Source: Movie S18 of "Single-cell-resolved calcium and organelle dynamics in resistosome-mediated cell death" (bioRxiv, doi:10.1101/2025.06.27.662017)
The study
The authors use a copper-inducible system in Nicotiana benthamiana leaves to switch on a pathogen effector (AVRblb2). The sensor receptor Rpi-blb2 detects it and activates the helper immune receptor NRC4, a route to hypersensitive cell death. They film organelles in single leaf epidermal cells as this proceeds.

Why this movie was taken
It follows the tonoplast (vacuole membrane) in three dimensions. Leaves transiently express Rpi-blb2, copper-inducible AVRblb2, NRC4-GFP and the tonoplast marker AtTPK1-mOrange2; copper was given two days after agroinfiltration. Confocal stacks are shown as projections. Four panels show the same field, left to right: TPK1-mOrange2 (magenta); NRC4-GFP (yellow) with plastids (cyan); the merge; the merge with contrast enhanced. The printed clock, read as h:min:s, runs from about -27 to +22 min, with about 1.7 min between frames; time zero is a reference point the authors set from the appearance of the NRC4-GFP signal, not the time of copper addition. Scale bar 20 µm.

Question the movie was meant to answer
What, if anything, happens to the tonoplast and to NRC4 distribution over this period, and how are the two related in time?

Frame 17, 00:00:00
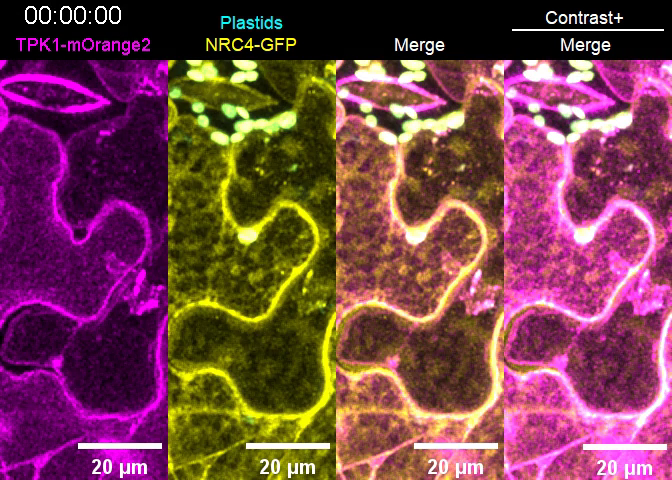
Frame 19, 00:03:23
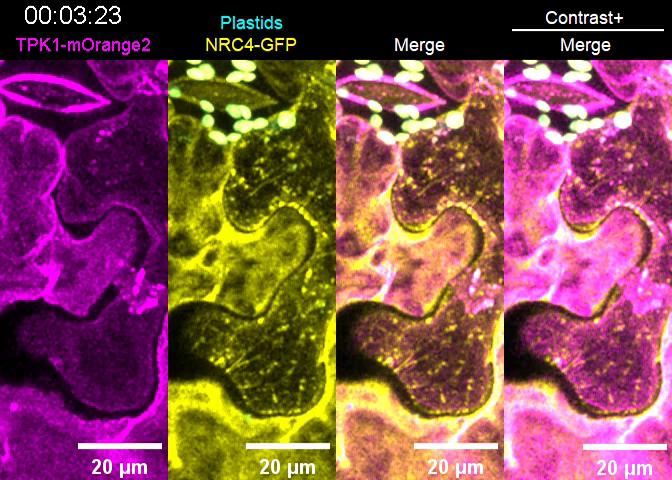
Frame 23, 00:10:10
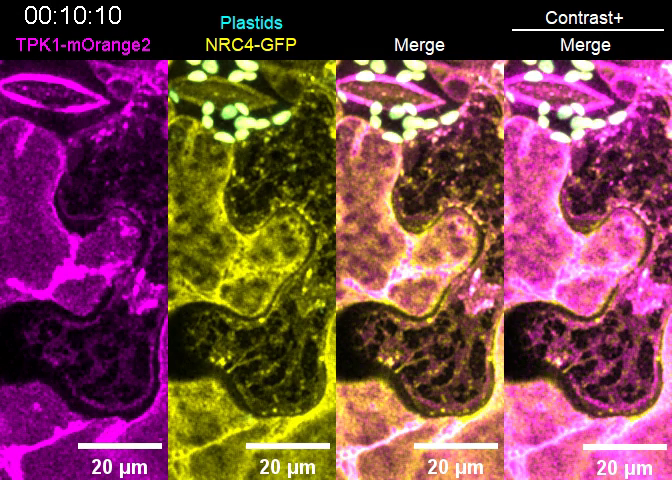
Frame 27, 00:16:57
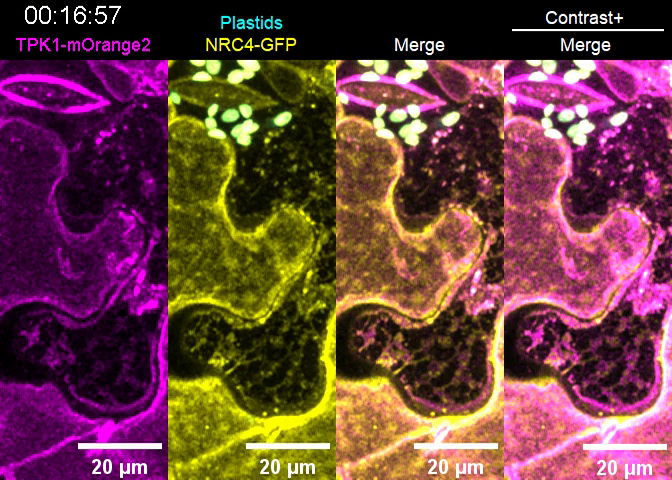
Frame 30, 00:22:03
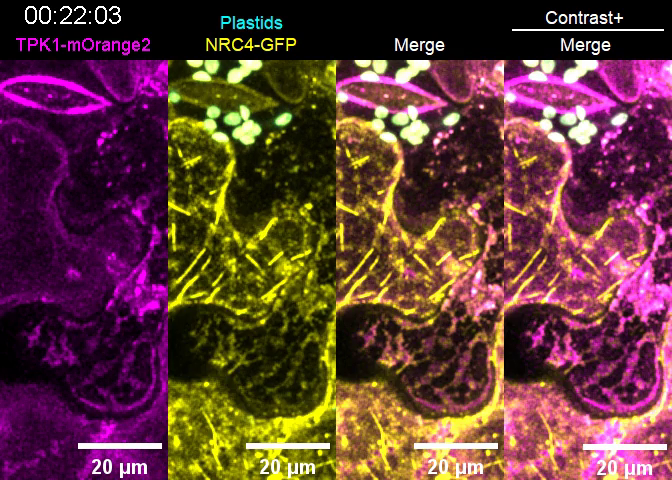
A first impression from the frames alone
Tonoplast change precedes visible NRC4 clustering, and the order repeats in a second cell. Seen: TPK1 over the wrapped cell's face drops sharply by frame 17, when NRC4 forms a smooth rim without clear puncta; puncta and streaks appear in frame 18. The enclosed cell drops in frame 27 and shows NRC4 streaks in frame 28. Inference: visible clusters may mark a stage after the vacuole has begun to respond, with the first active NRC4 complexes too small or too few to resolve. Alternatively, both follow one earlier event such as ion influx. The sampling interval is about 1.7 min and there are only two or three cells, so the order is suggestive.

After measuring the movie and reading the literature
Vacuole membrane marker dims before immune receptor clusters
In three dying leaf cells filmed in two movies, a vacuole-membrane marker lost about half its brightness shortly before the immune receptor NRC4 gathered into lasting visible clusters, whereas the paper's text says the dimming came after; a third movie did not show it and a fourth was unclear.

When NRC4 is switched on, the leaf cell eventually loses its vacuole. Does the vacuole membrane respond before or after NRC4 gathers into visible clusters?

What cannot be tested here comes first: no movie shows TPK1, NRC4 and calcium together, and there is no resistosome-dead control with TPK1. One of the three other TPK1 movies, S19, shows no TPK1 step when clusters form. Only an order in a few cells can be claimed, not a cause.

In the wrapped cell TPK1 holds near 105 display units and falls to 47 at frame 17, to 0.40-0.46 of its previous value in 12 of 12 sub-blocks. Single-frame spot counts are poor, because moving cytoplasm also looks spotty. Lasting clusters differ in staying put: the NRC4 pattern in frame 17 does not match frame 18 (correlation 0.35, as before), while frame 18 matches frame 19 at 0.77. The enclosed neighbour halves at frame 27; its pattern is fixed by 28->29 (0.86), with a borderline 0.59 at 27->28. Guard cells stay constant. The true lead is between just above 0 and 3.4 min. NRC4's face pattern also smooths in the very frame TPK1 falls, so the tonoplast precedes lasting clusters, not the first NRC4 change.

S17 refines this in one cell at 12.9 s per frame: TPK1 is half fallen at -1.93 min, and NRC4 spots become distinct around -0.2 to +0.4 min. The wall stays in focus, which argues against the cell merely leaving the imaged depth. S23 is ambiguous, since NRC4 falls with TPK1. Totals: three cells in two of four movies.

The paper's text gives the reverse order. Its Fig. S11D, made from this movie, shows TPK1 already dark at time zero, where a faint punctum is marked, and plots area coverage, still 98.6%, which misses the intensity step. If that punctum counts, the two events share a frame in this movie and the lead rests on S17.

That visible clusters are a late stage is the authors' own conclusion from calcium. The tonoplast fall fits their sequence, but small active complexes causing it is untested; both could follow an earlier ion influx. The even fall with full coverage could be fluorophore dimming or protein loss. LifeAct-mOrange2 shows no matching step but is confounded. An acid-insensitive TPK1 tag imaged with calcium every few seconds would decide. I rate this a modest correction of timing.

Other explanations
(a) Cell face leaving the imaged depth, about 0.15 as main cause here. For: the surface moves and dark gaps open (frames 15, 18 on); NRC4 also falls, to 0.70. Against: TPK1 falls further, to 0.43; authors' coverage is 98.6% at time 0; S17 shows it on an in-focus rim. (b) Detection lag, puncta below resolution or one faint punctum already present at frame 17: about 0.5, not excluded; partly the first reader's own idea. (c) Real loss or redistribution of tonoplast protein, about 0.4. Against: even fall, with patchy coverage (73%) only about 10 min later in Fig. S11D. (d) Dimming of the fluorophore, e.g. acid cytosol, about 0.3. For: even, fast, coverage kept; mOrange2 is on the TPK1 C-terminus (supplement), which faces the cytosol, and is moderately acid-sensitive (established knowledge, untested here). Against: LifeAct-mOrange2 in S11 declines gradually with NRC4-GFP and shows no halving step in 4 of 4 regions, though actin loss confounds this; S19 has the same tag and no step. (e) Bleaching or laser step, under 0.03, rejected by the guard cell. These mechanisms can overlap.

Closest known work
Nearest: the source preprint 10.1101/2025.06.27.662017 (opened; no PMC id). Same data and same idea that puncta follow activation; left as new is only the measured order of TPK1 intensity before clusters, which corrects its text. PMC11467418 (opened by keyword passages): active PML5 acts at the tonoplast, changes vacuole shape, raises cytosolic calcium; differs because the receptor itself sits on the vacuole and no marker intensity is timed against clustering in the passages read. PMC9298278 (abstract opening only): autoactive NLR fragment targets plasma-membrane proton pumps; relevant only to the pH rival. PMC10410763 (abstract opening only): helper NLR membrane association and resistosomes; no tonoplast timing there.

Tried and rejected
Bleaching or illumination: rejected. NRC4 rim enrichment in S18: not measurable, rims saturated. Band-pass skew and single-frame spot counts: too confused with cytoplasmic strands, replaced by the persistence test. LifeAct-mOrange2 as a quenching test: no step, confounded by actin loss. Cytosolic mRFP in S4: persists in patches while puncta form, declines slowly, clock not puncta-aligned; rough check only. S23 as a clean repeat: rejected. S19: did not repeat. Three searches of open PMC titles and abstracts only; absence in print not established.

